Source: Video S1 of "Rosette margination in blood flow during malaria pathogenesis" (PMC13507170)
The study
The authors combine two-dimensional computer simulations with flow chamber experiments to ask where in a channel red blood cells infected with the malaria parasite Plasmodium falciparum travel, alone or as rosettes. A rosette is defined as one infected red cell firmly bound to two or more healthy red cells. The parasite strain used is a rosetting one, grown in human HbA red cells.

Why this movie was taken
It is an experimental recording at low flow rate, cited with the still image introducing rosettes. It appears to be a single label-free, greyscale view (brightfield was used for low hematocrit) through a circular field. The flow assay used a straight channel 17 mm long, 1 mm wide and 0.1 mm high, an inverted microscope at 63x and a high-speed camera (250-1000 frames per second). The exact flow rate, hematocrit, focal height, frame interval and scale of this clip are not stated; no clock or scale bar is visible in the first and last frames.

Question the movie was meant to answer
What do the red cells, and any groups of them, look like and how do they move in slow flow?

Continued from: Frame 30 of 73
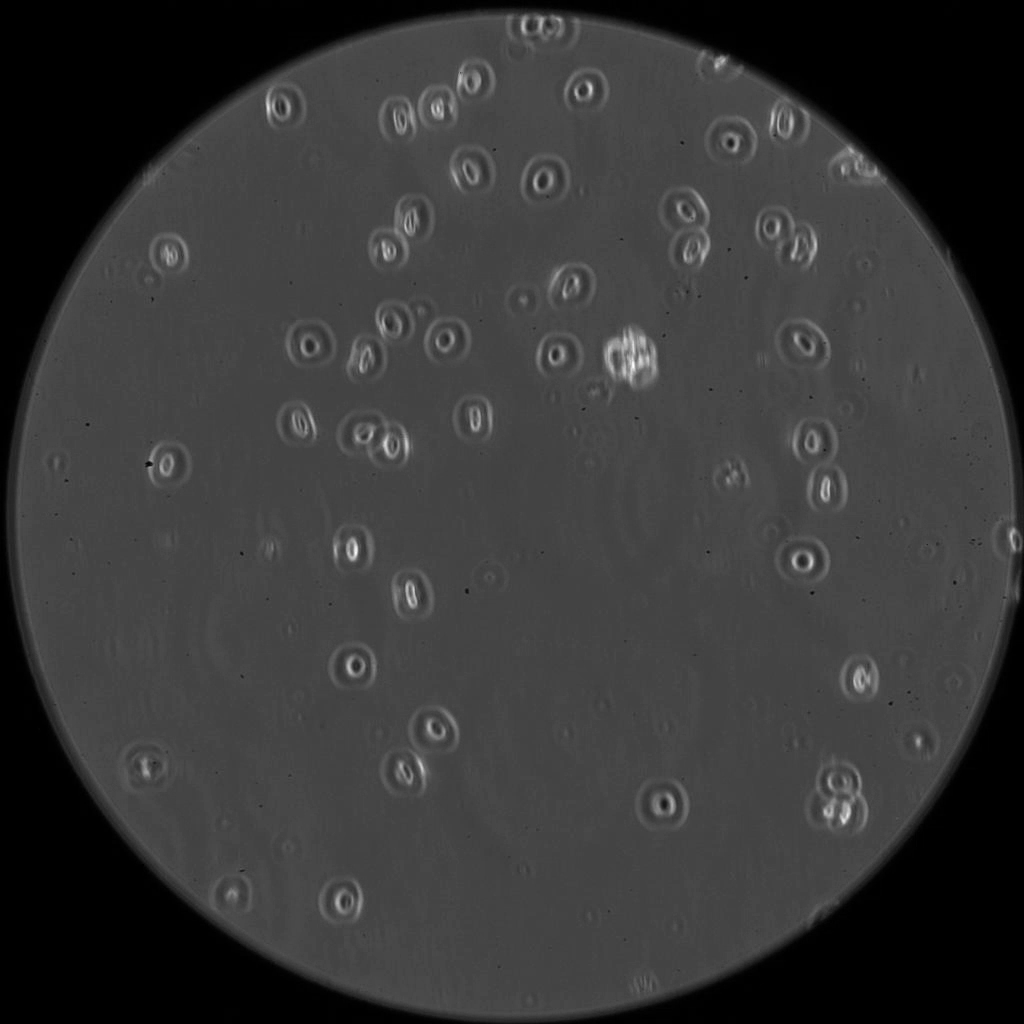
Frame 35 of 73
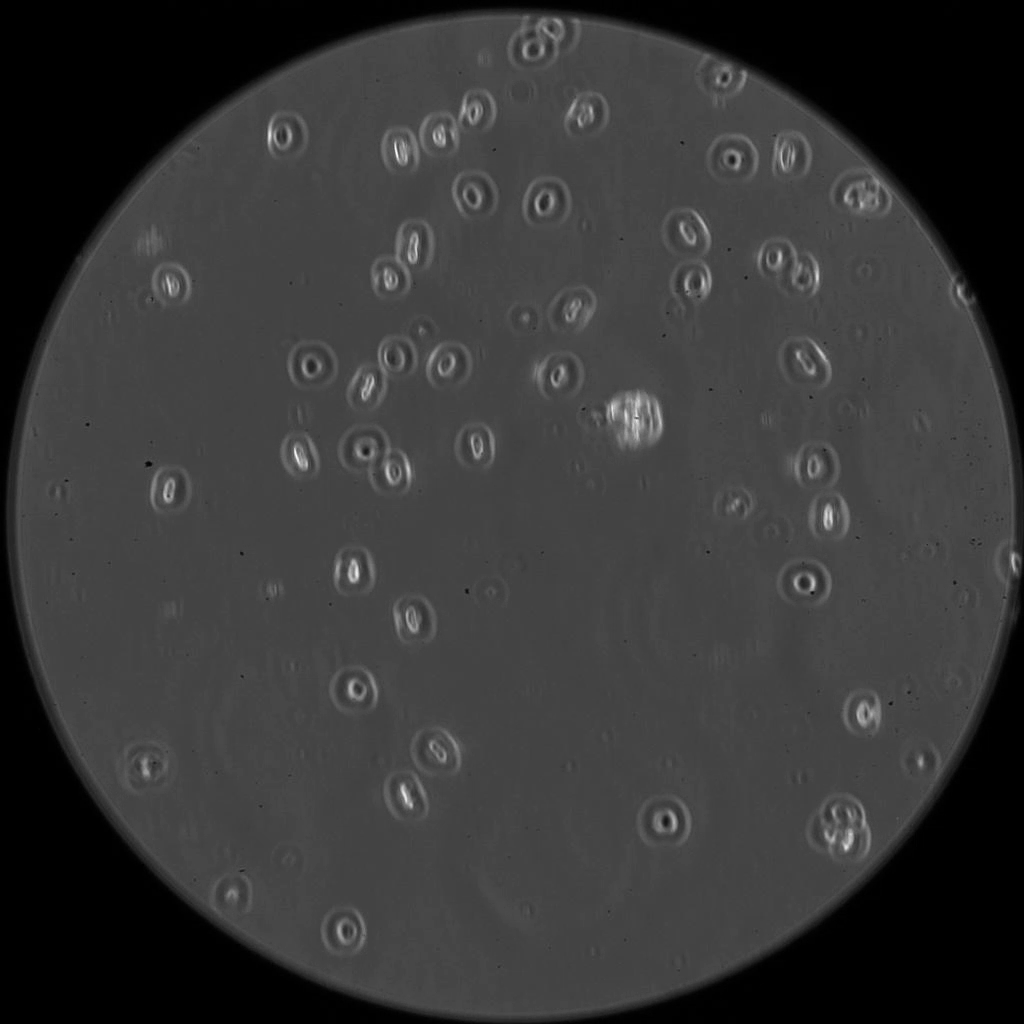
The flow has now carried the clump clear past the second disc, which keeps its own slow course. The clump covers about three times the disc's distance and overtakes the small particle that was ahead of it, which does not keep its pace. Several faint particles elsewhere match its speed, which supports faster fluid farther from the wall, not anything special about a rosette, as the cause. The clump stays compact as its curved cell edges give way to a rounder, streaked face, consistent with further turning; some streaking along the flow may be motion blur.

Shear keeps testing the pairs. The single cell downstream slides further over its slower doublet instead of locking to it, so their overlap was probably overtaking. Two other contacts open or slip as one partner leads, among them the right-hand pair that touched at the start, while one upstream pair still moves together. An upstream cell turns from tilted to face-on and another the opposite way, fitting slow tumbling. A small overlapping group entering at the side is a new candidate for cohesion. The two blurred cells remain fixed.

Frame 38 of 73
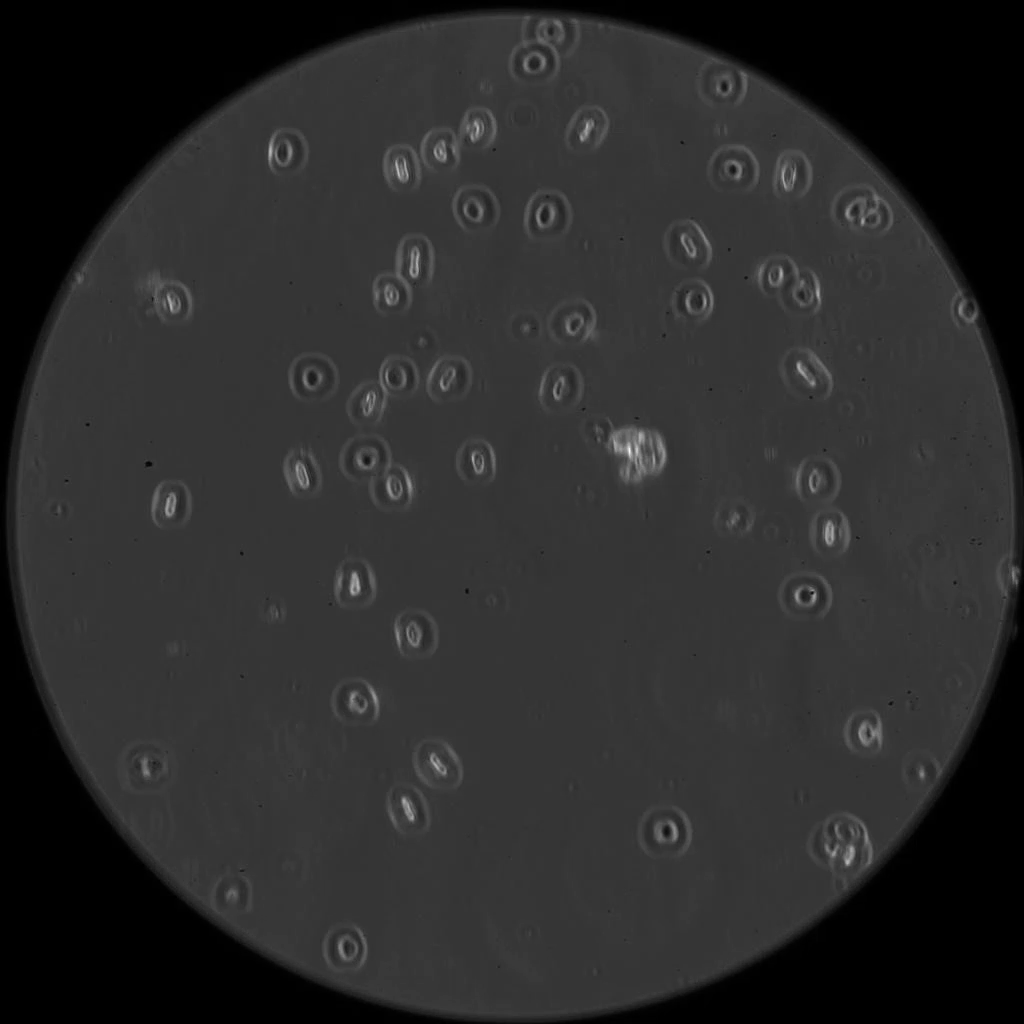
The clump keeps turning as a cohesive body in fast fluid: its rounded face breaks into packed lobes, one now protruding downstream, while it travels about three times as far as the face-on discs. The small particle it was passing now trails on its upstream side, so brushing past did not capture it. Faint streaked particles keep the clump's pace, and two of them catch up with and overlie slower cells upstream, again pointing to position in the flow profile, not adhesion, as the source of speed.

Shear separates the overlapping pair at the upstream edge, where the leading cell advances much farther than its partner, and makes another pair slip. The single cell downstream slides deeper over its doublet, weakening any case for bonding there. The small cluster at the side moves together as its overlapping cells become clearer, so it remains a possible small rosette, though infection is unproven. The two blurred cells stay fixed.

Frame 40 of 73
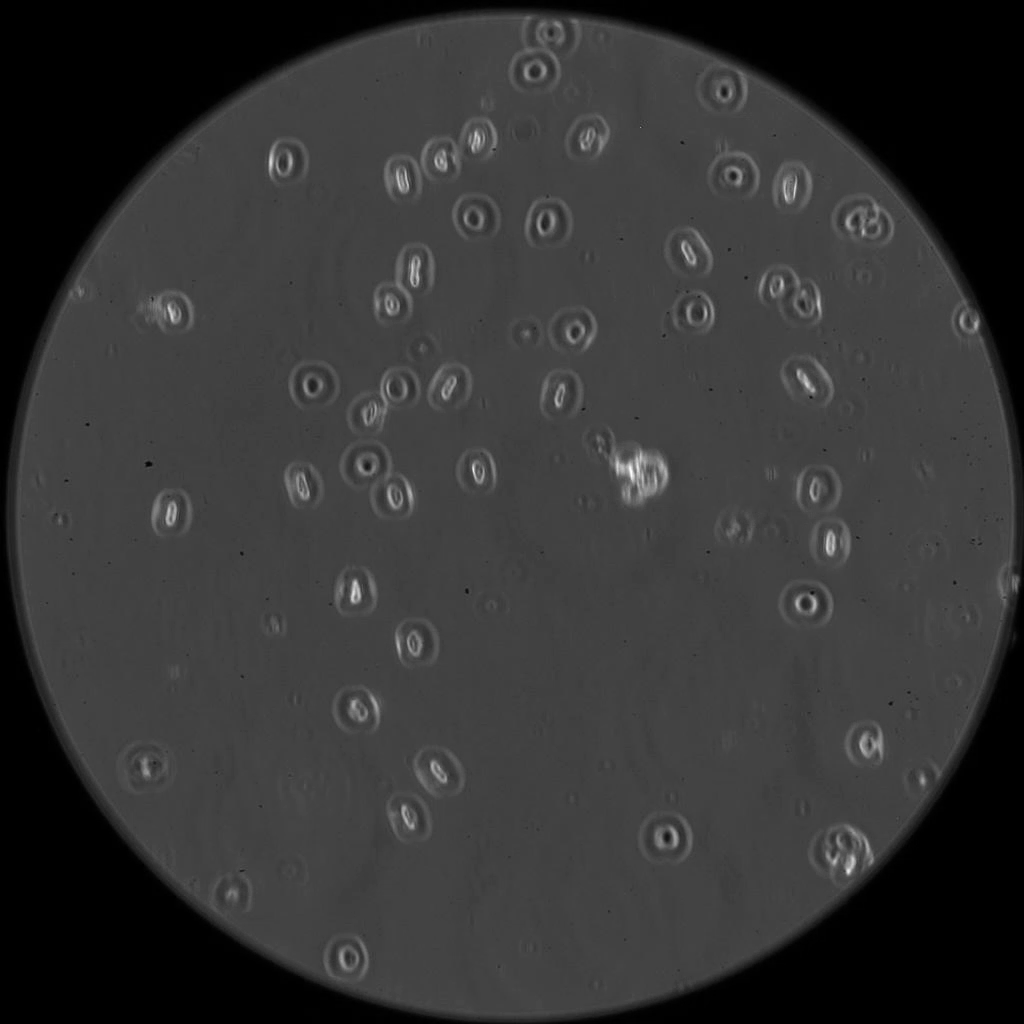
The clump keeps travelling in fast fluid and turning: a rounded cell edge now emerges on its upstream side while a lobe still projects downstream, so its cells stay packed together as they reorient. It covers about three times the distance of the face-on discs. The small particle behind it moves only about half as far and drops further back, confirming that passing contact did not capture it.

A faint smeared body, perhaps debris or a cell fragment, draws level with a slow cell on the far left at slightly more than the clump's speed, again fitting a faster layer of flow.

Differential speed still separates overlapping cells. At the upstream edge the trailing cell barely moves while its partner leads away, and a left-hand pair slips slightly. One overlapping right-hand pair and the small side cluster keep their arrangement, consistent with binding or with shared depth. The downstream group stays overlapped, with little relative sliding over this short step. The two blurred cells remain fixed.

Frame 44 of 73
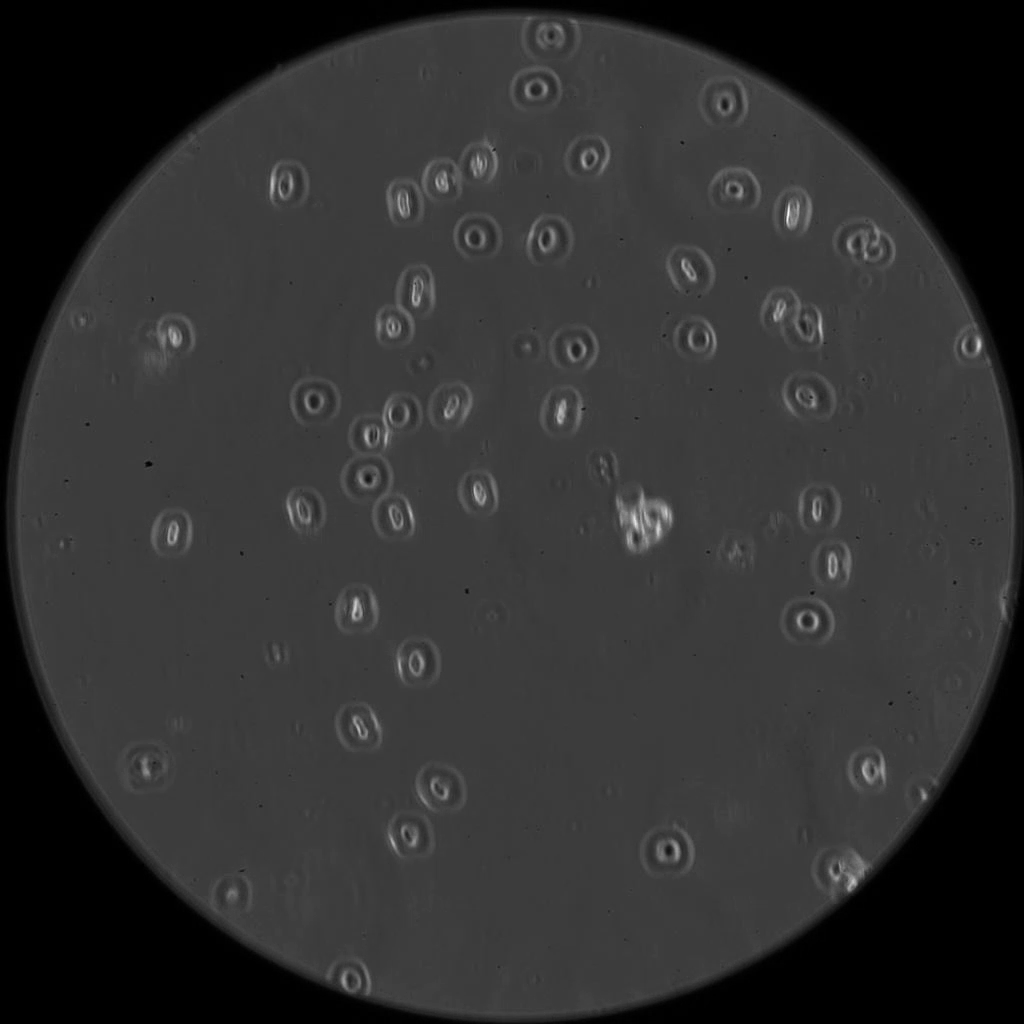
The clump still holds together as fast fluid carries it, travelling about three times as far as the face-on discs and nearly twice as far as most tilted cells. The pale, rounded cell on its upstream side now stands out more clearly but does not fall behind, so it probably belongs to the aggregate and is turning into view. The small particle trailing it drops further back.

The smeared body on the far left overtakes and clears its slow cell without slowing, so that overlap was passing, not capture. At the upstream edge the faster disc draws free while its former partner barely creeps, at roughly a tenth of an ordinary disc's pace, so it is probably touching the wall. In the downstream group a disc emerges as the overlapping bright material slides ahead, so at least part of that group is unbound. One overlapping right-hand pair and the small side cluster still move together, but the pair that touched on the right at the start is now clearly apart.

Several tilted cells open toward face-on, fitting slow tumbling, and the two blurred cells remain fixed.

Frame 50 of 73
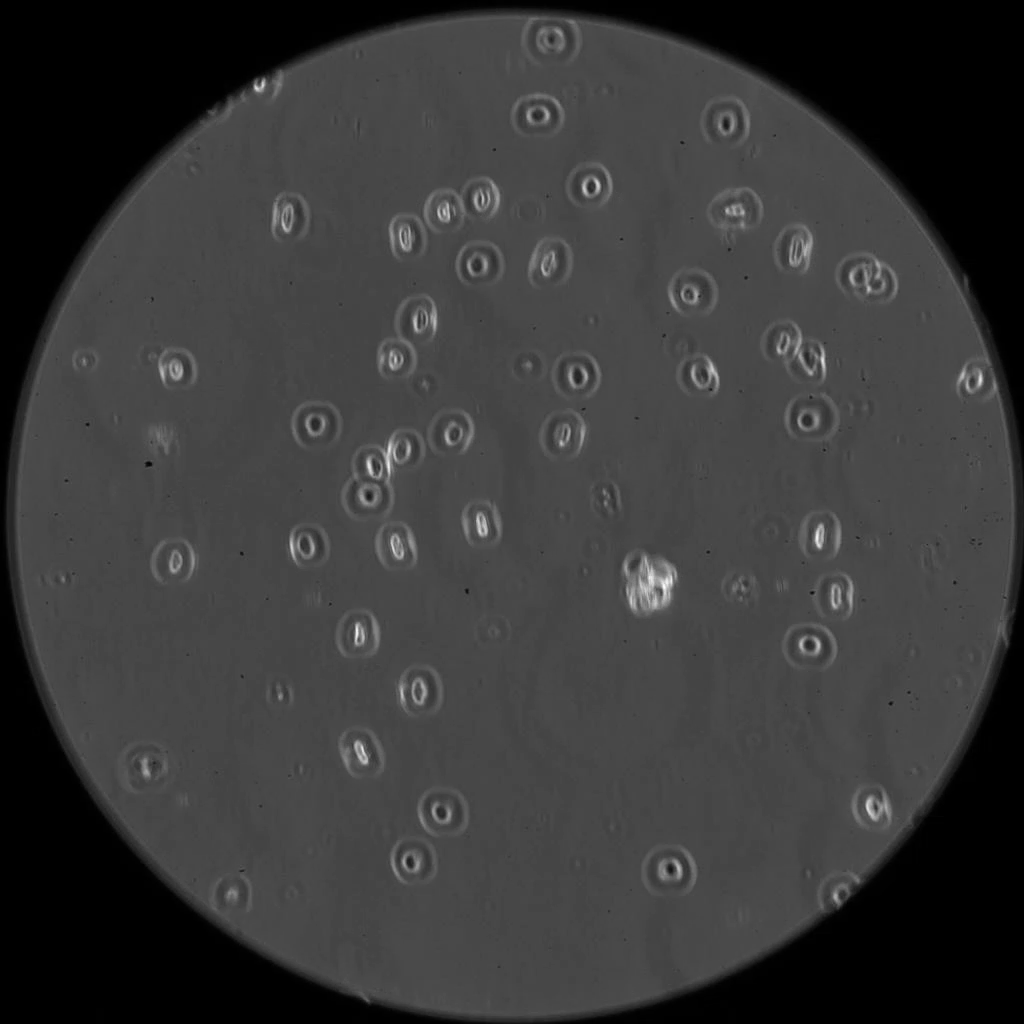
The clump goes on turning as one bound mass. The pale cell on its upstream side swings in against the packed lobes without lagging, which confirms it belongs to the aggregate. The clump travels nearly three times as far as most face-on discs, but the smeared body at the far left goes farther still, so the fastest fluid probably lies beyond the clump's depth.

Shear also creates chance groups. Left of centre, a faster tilted cell catches a slow face-on disc and overlaps it while a third cell closes alongside, a rosette-like cluster that needs no adhesion. The downstream group ends the opposite way, its bright material gone ahead and a lone disc left behind.

A slow disc at upper right foreshortens along the flow into a bright bar across it, an end-over-end tumble, while two tilted neighbours open face-on. Many faster cells stay narrow and elongated along the flow, probably rolling like wheels. The overlapping right-hand pair and the side cluster still move together, and the two blurred cells remain fixed.

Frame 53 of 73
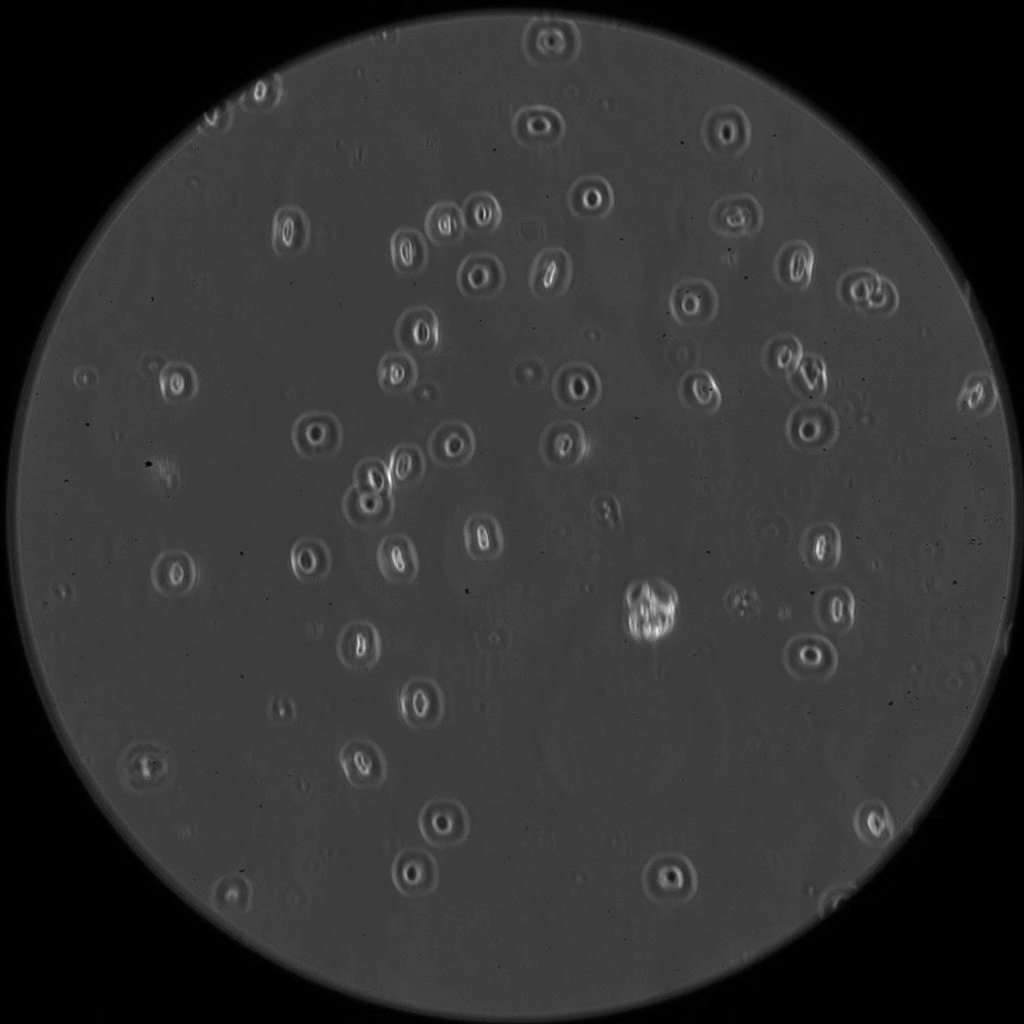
The three cells that met left of centre are behaving as passers-by in shear, not as a rosette. The tilted cell slides further over the slow disc, and the third cell advances about twice as far as that disc, so the fluid carries each at its own speed despite close contact. The clump behaves differently: it covers about three times the distance of most face-on discs without shedding cells. The pale cell swings further in, and several lobes with curved edges become clearer around the mass, fitting continued turning of adherent cells. No parasitized hub can be identified.

The slow disc at upper right passes through its edge-on bar and starts to open again while a faint streaked particle pulls clear downstream of it, so the second half of an end-over-end tumble is under way. Downstream at left, one tilted cell opens while another near the centre narrows, fitting slow reorientation. The overlapping right-hand pair keeps its shared motion, and the two blurred cells stay fixed.

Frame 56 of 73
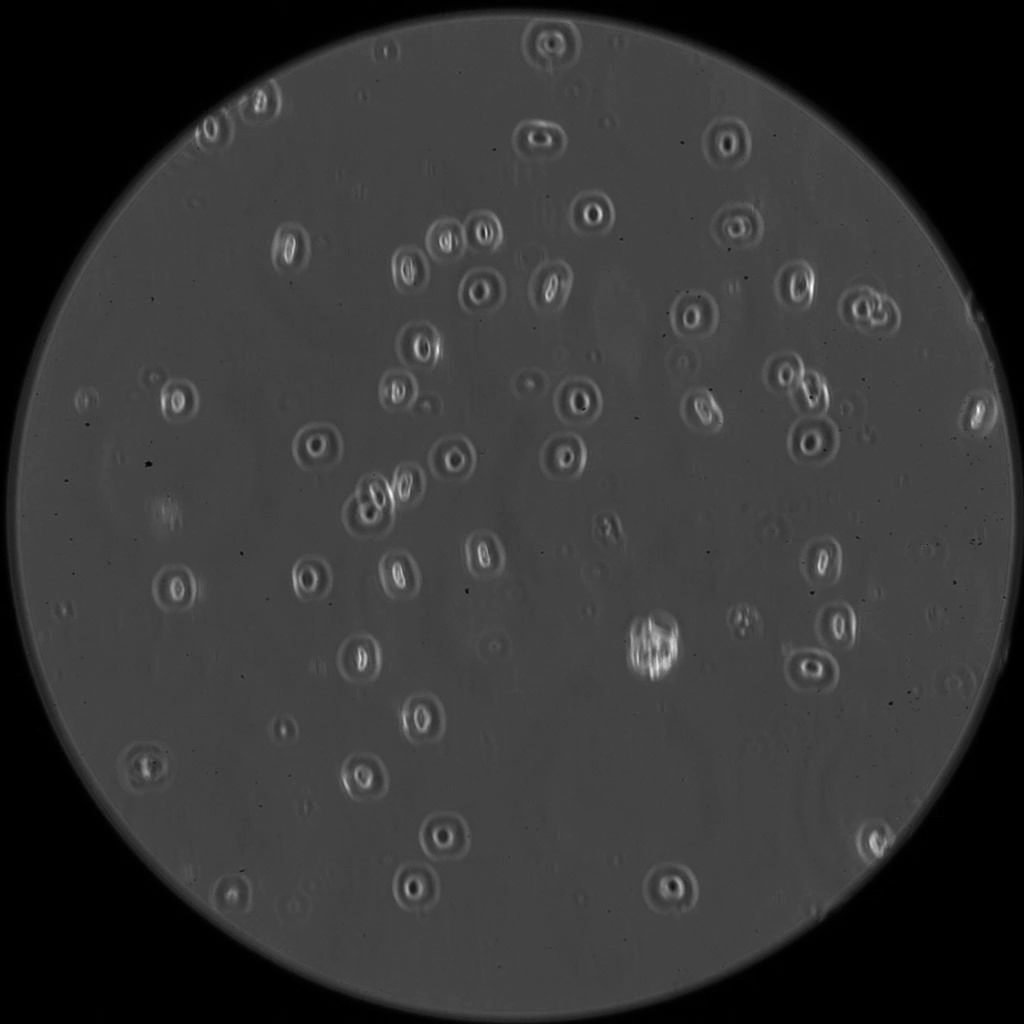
The clump turns again without shedding cells: its upstream lobes, still separate at the start, fold into a longer, streaked mass, and the pale cell thins to a rounded margin at the upstream end. Turning probably accounts for much of this, although motion blur may exaggerate the lengthening. It covers nearly three times the distance of the face-on discs and leaves a faint granular body beside it behind, while the smeared body at the far left remains slightly faster.

Left of centre, shear keeps working on the three passers-by. The tilted cell gains further on the slow disc, and the third travels almost twice as far as that disc. The overlapping pair at far right still moves together, so binding remains possible there.

Two slow discs, one upstream and one to the right of the clump, begin to flatten along the flow, consistent with the start of end-over-end tumbles. The upper-right disc opens to face-on again, completing a tumble of about ten frames. The two blurred cells stay fixed.

